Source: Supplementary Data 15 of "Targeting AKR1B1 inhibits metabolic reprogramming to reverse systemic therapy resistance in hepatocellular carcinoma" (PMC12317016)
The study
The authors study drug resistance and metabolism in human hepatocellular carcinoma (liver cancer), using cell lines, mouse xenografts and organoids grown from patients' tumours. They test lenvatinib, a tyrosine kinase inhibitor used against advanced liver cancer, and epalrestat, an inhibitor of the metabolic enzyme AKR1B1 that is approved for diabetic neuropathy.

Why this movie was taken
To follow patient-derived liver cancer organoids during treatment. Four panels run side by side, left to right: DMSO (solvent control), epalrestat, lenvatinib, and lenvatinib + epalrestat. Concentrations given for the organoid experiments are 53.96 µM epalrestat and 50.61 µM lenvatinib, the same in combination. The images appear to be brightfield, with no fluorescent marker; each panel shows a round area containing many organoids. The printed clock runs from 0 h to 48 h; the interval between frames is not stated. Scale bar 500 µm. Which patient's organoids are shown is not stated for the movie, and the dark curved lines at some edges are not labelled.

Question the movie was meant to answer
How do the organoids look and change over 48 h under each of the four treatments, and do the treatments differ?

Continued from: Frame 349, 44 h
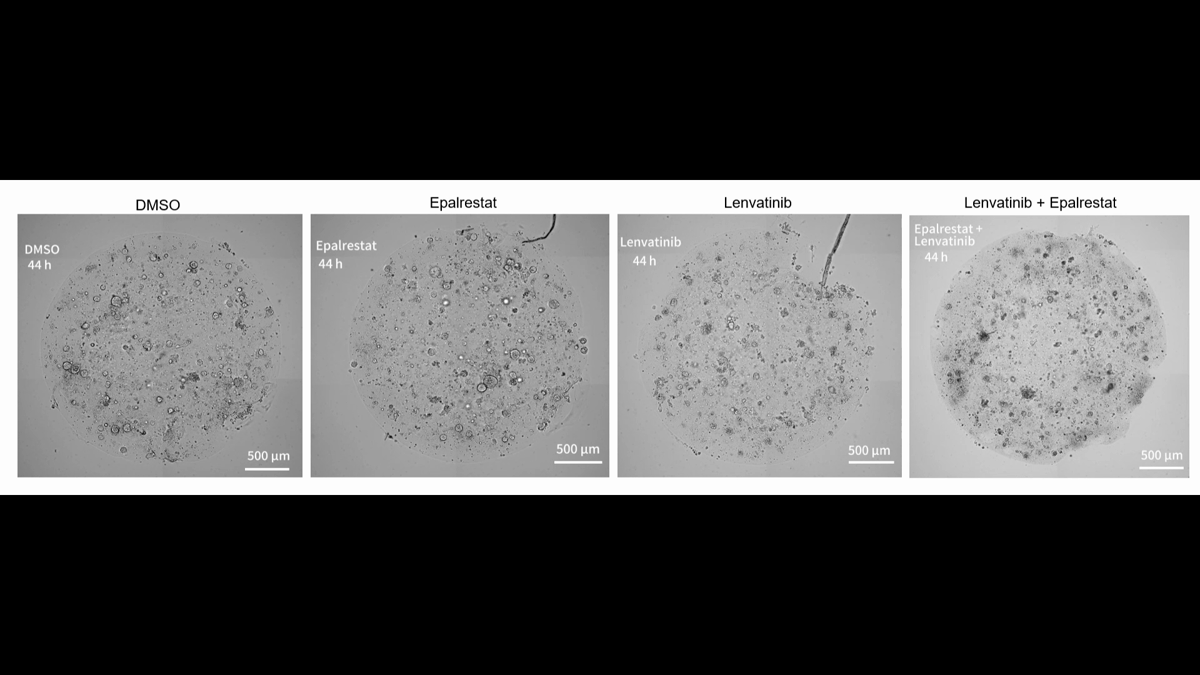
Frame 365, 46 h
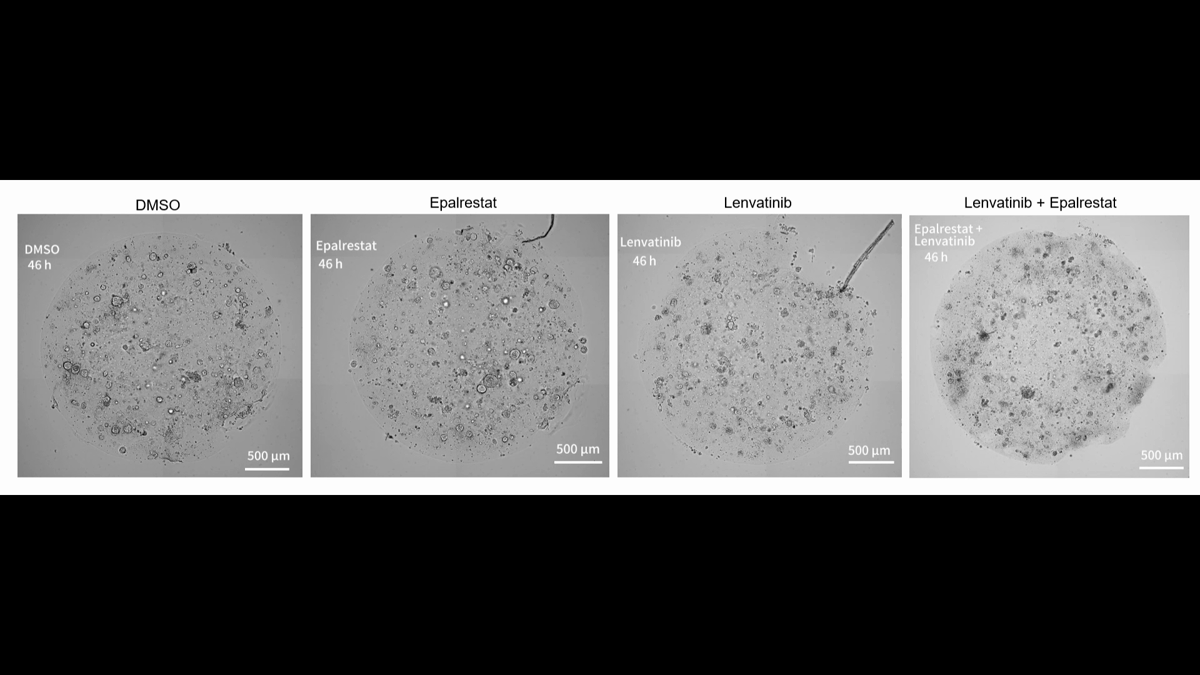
The lenvatinib culture's organoids stay anchored in the gel through 46 h, while loosely held cells at its margin are pushed about by the fibre. Between 44 and 46 h the fibre's tip shifts roughly 150 µm along the margin, and the raised group of small rounded bodies there becomes a flatter, denser cluster around it. These are probably tumour cells or fragments with weak attachment to the gel, so their rearrangement reports mechanical contact more than drug action. Organoids just inside the margin keep their positions, and the fibre's blunt outer end, now in view, supports an inanimate object.

The dark, irregular bodies deeper on that side have not visibly regained clear centres, so the collapse noted by 44 h may be lasting, though two more hours cannot prove cell death.

In the combination culture, the collapsed large organoid keeps its strand, and the compact organoids do not break up further. Ring-shaped organoids persist under DMSO and epalrestat, so this step keeps the difference already present rather than adding to it.

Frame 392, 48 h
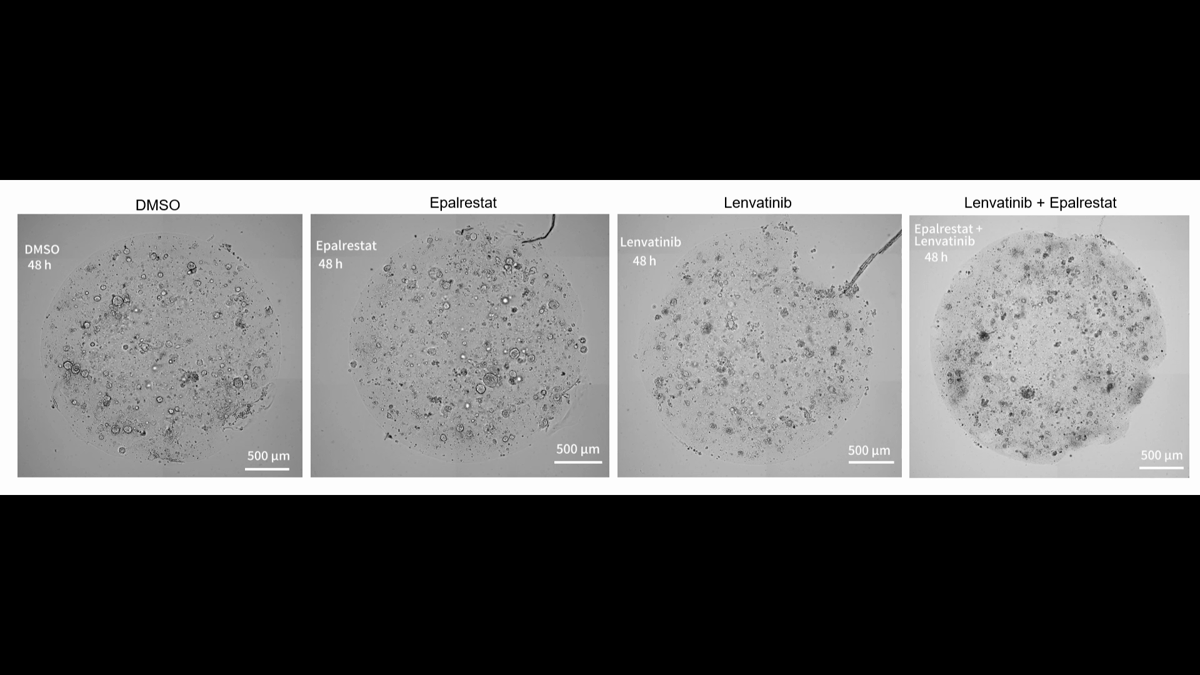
In the final two hours the organoids barely change, and the slow divergence between the cultures matters more than any single event. At 48 h, DMSO and epalrestat hold about as many clear-centred rings as at the start, around 20 each, so much of their epithelium probably still seals and inflates lumens. Lenvatinib alone keeps about a quarter of its starting number, and the combination almost none, with many more dark, compact bodies.

Gradual lumen loss and condensation would fit lenvatinib stress weakening ion pumping, junctions or survival. The combination looks further along than lenvatinib alone, but with one culture each and a gel that itself darkened relative to its medium, synergy would need replicates and viability or death markers. In the combination culture, the spiky clump is ringed by small rounded bodies, possibly shed or dying cells, and the collapsed large organoid keeps its strand.

The lenvatinib fibre shifts slightly along the margin, leaving cells crowded there. The bay in this gel was already present at 0 h, before the fibre came into view, so contact may have packed cells along it but did not create it.

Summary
Liver cancer cells from a patient form organoids: adhering epithelial balls, many probably enclosing a lumen that ion pumping inflates and junctions seal. At 0 h all four cultures hold clear-centred rings in similar number, among compact clumps and debris.

The cultures then diverge in order. With both drugs, rings with clear centres fall to about half by 10 h, dark compact bodies multiply by 16 h, and almost no rings are left by 26 h. The largest hollow organoid there, about 130 µm across, keeps its outline to 16 h, buckles by 20 h and packs into a dark mass under 100 µm by 40 h. Lenvatinib alone holds nearly all its rings at 10 h, declines from about 16 h and keeps about a quarter at 48 h. DMSO and epalrestat stay near 20 rings throughout. The remnants stay in place, so this is lumen loss and condensation, not disintegration. Under lenvatinib, strands frame a space beside a thin-walled cyst from 20 h; it widens to 26 h and opens by 28 h, while small clear compartments of the cyst persist. Some movement at the gel margins follows loose fibres.

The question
The movie answers this partly. DMSO and epalrestat organoids largely keep their rims and clear centres, and epalrestat alone looks much like solvent. Lenvatinib makes organoids darker, more compact and less often ring-shaped. The combination reaches the same state earlier and goes further, with about 1 clear ring left against 6 under lenvatinib alone, from starts of 27 and 24. That is what an added effect of epalrestat would look like. However, there is one culture per treatment and no viability marker, and the combination gel also lost about 9% of its brightness relative to its medium, which the others did not. Small-ring counts at this resolution are approximate. The movie therefore supports a lenvatinib effect, suggests that epalrestat speeds it, and does not establish synergy, cell death or overcome resistance.

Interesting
First, organoids lose clear lumens without breaking up, earlier with both drugs. Epithelial transport or sealing might fail before adhesion does. I am fairly sure of the appearance and unsure of the cause. Focus stacks, a dye-leak assay, ZO-1 staining and a live caspase reporter would separate leakage, lost pumping and death; washout would test reversibility, and replicate wells would test the earlier timing.

Second, thin sheets contract before many rings collapse. In the combination gel a faint patch about 200 µm wide draws into a star by 8 h and a dense mass by 24 h, and a funnel-shaped sheet shortens too. Contractile cells, perhaps residual stroma, may be pulling, and similar cells could frame the space under lenvatinib. Confidence is low. EPCAM and vimentin staining and a myosin inhibitor would test this.

Third, the combination gel darkens steadily relative to its medium and its margin is lobed by 10 h, although its total area hardly changes. Drug precipitate, released cell material or altered matrix could be responsible. Cell-free gels with each drug, imaged in the same way, would show which.

